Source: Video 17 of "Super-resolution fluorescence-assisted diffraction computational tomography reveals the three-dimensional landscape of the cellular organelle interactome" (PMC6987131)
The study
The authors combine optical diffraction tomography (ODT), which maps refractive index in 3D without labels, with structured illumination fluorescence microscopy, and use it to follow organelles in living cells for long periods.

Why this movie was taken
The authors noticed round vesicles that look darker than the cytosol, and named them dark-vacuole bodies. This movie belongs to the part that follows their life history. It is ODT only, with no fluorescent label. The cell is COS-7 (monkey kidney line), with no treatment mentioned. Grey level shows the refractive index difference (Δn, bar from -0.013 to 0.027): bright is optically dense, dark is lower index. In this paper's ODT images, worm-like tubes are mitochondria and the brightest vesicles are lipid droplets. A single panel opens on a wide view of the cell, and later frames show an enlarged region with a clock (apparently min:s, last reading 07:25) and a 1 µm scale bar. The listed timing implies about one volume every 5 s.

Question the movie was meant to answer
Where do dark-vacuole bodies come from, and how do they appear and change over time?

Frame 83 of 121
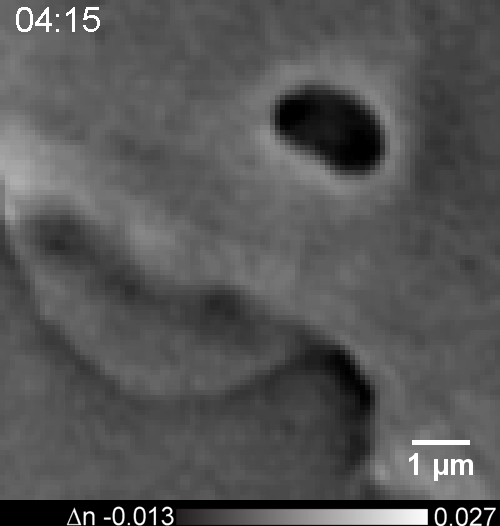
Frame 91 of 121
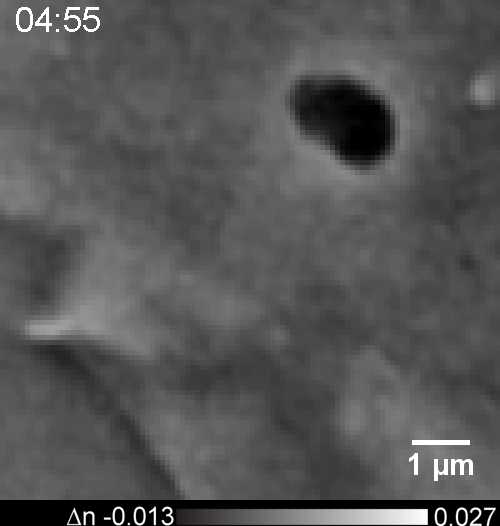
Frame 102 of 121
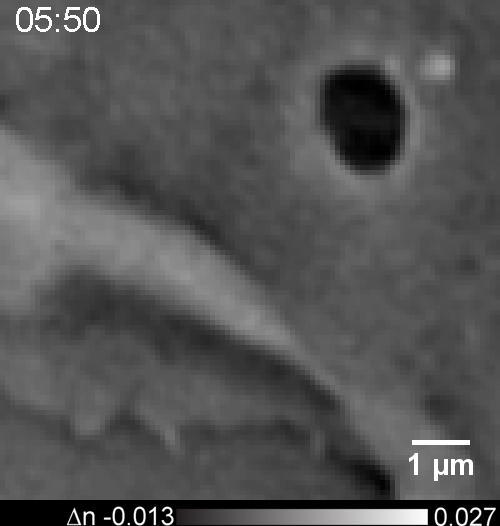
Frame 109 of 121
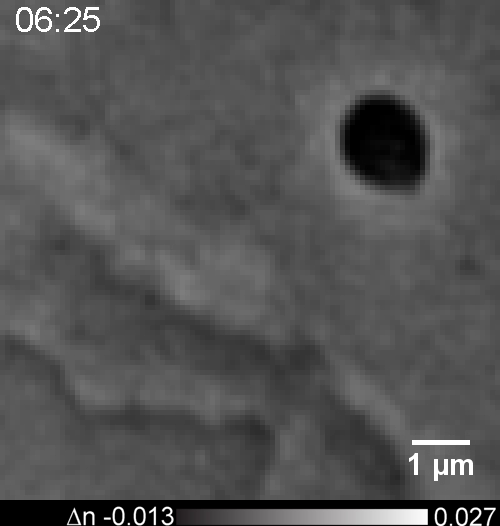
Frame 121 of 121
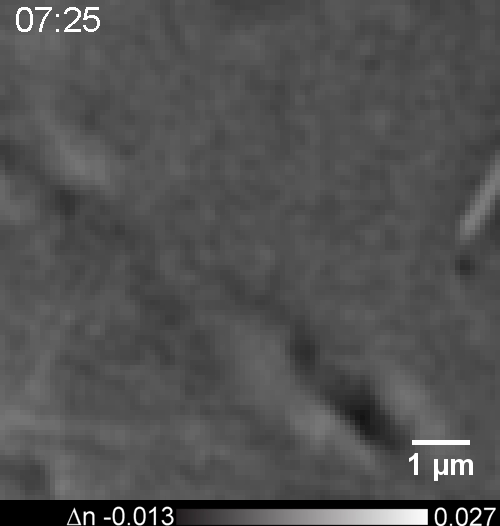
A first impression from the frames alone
A full-size vacuole disappears within one 5 s step and leaves no remnant. Seen: at 06:25 the vacuole is dark, sharply bounded and about 1.6 µm wide. At 06:30 its place matches the surrounding cytosol and stays that way. No shrinking remnant, fragment, scar or new surface pit appears. Neighbouring structures (broad ridge, sheet edge, tiny dark spot) carry on across the same step, which argues against a global focus jump. Established: macropinosomes can mature and shrink, or return to the plasma membrane. Inference: regurgitation or rupture fits better than slow drainage. Reopening of a pocket that never fully sealed is also possible. The background asks where these bodies come from; this is an unexpected end for one of them.

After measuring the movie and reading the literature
Swallowed fluid bubble vanishes within five seconds
In one event, a fluid-filled bubble about 1.5 micrometres wide, taken in at the edge of a monkey kidney cell, stays dark for almost five minutes and is gone in the next 5-second image; why is untested, though opening back to the outside is likeliest, and the authors already print this before-and-after pair in their Figure 5b.

What is missing comes first. The other z-planes, the area right of the crop and any marker of fluid, membrane or damage were not available, so cause is untested. The abrupt ending is one vacuole in one cell; 0 of 3 other movies opened shows an independent one.

At the ruffling edge of this cell, folds close around medium and leave a dark vacuole that stays dark for almost five minutes. At 06:25 it is sharp and 1.49 µm across; at 06:30 it is gone. The site brightens from 5 to 78 grey levels and matches surrounding cytoplasm within noise, and the bright collar round it disappears in the same step. No small remnant, fragment or pit is visible. The first reader's observation is confirmed. I add that the vacuole moved faster and rounded up over its last ten seconds. It was not perfectly constant: it grew in the first minute, its deficit drifted, and its area fell about 10% in the last two intervals.

The step is not a global artefact. A tiny dark spot keeps its place and contrast, and the sheet edge continues. Video 19 is the same cell at the same time, by its mitochondria. There the top of the vacuole lies on the lower border, withdraws downward, and does not reappear, while mitochondria stay in focus. Escape upward is excluded; escape to the right or out of the displayed plane is not.

Two other bodies end differently. In Video 20 the marked body goes from black to about two thirds of background in roughly seven minutes, and in Video 19 another goes from black to brighter than cytoplasm in about five.

The best reading is emptying to the outside, by fusion or by reopening of an incompletely closed pocket, about 60%. Against it, the body the authors call a fusion to the plasma membrane fades slowly. Rupture into the cytosol would look almost the same at this frame rate. In acinar cells rupture is mostly followed by death, but about 27 minutes later, so the minute shown here cannot test it.

The authors knew of this event: Figure 5b prints the 06:25 and 06:30 panels side by side, and their text says 23 of 26 such bodies collapse into the plasma membrane. Rupture, fusion and failed closure of such vacuoles are described elsewhere. The finding is real but already shown. What remains is a possible fast-versus-slow difference, one case against two.

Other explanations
1. Rupture into the cytosol, about 18%. For: equally abrupt; diffusion would dilute the fluid between volumes. Against: no lasting local dilution or visible damage over the next 55 s. Rupture of larger endocytic vacuoles in acinar cells is mostly followed by blebbing and death, but death there came about 27 min later, so this movie is too short for that test.
2. Left the crop or the displayed plane, about 17%. For: it was accelerating; a dark body in Video 20 moves about 1 µm per step by eye; one plane shown. Against: from frame 109 it needed roughly 2.7 µm in 5 s to clear the right edge; upward exit is excluded by Video 19; neighbours stayed in focus and no blurred ghost or collar remained. Exit to the right, or lifting out of plane, is not excluded.
3. Gradual drainage, shrinkage or tubulation, about 3%. For: area down 10% in the last two intervals. Against: the deficit was still 597053 in the last frame.
4. Splice, dropped frame or global focus jump, about 2%. Against: continuous clock, stable spot, continuous sheet, independent crop.

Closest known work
Nearest: PMC6987131 (opened, source). Same vacuole, before/after pair printed, collapse into the plasma membrane given as the usual fate. Left as new: only the one-step speed of this one ending, beside the slow fade of two others.
PMC6023832 (opened, passages): endocytic vacuoles in pancreatic acinar cells rupture or fuse with the plasma membrane, fusion proved by dye exchange. Same rival endings; different cell, giant vacuoles (>2.5 µm), dyes used.
PMC8355319 (opened, passages): in macrophages given a PI3K inhibitor, ruffles that seem to close retract to the plasma membrane. Same failed end; differs in drug treatment and in the vacuole here lasting about 5 min.
PMC8261248 (opened, passages; review): macropinosomes shrink and recycle; cites exocytosis of large endosomes alongside macropinocytosis (Falcone 2006, not opened).
PMC7262877 (abstract only): exocytosis of contractile vacuoles and postlysosomes in Dictyostelium.

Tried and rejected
- Automatic tracking of dark bodies in Video 20 to count abrupt endings: the crowded, moving field broke tracks, and a track ending at full contrast (frame 198) was a linking failure by eye. No ending count is claimed.
- Matching Video 20's opening view to Video 17: correlation at most 0.29, no usable overlap.
- Fine registration of Video 17's zoom onto Video 19: inconsistent positions, so only the wide-frame match is used. The automatic scale-bar reading in Video 19 was unreliable and is not used.
- Fades in Videos 19 and 20 were read inside the authors' drawn circle, which may colour the values; they support only "minutes, not one step".
- A drop in fine-grain noise near frame 109 was checked as a possible splice; another region shows no step there.
- Searches for regurgitation timing in fibroblasts or COS-7 found nothing closer.

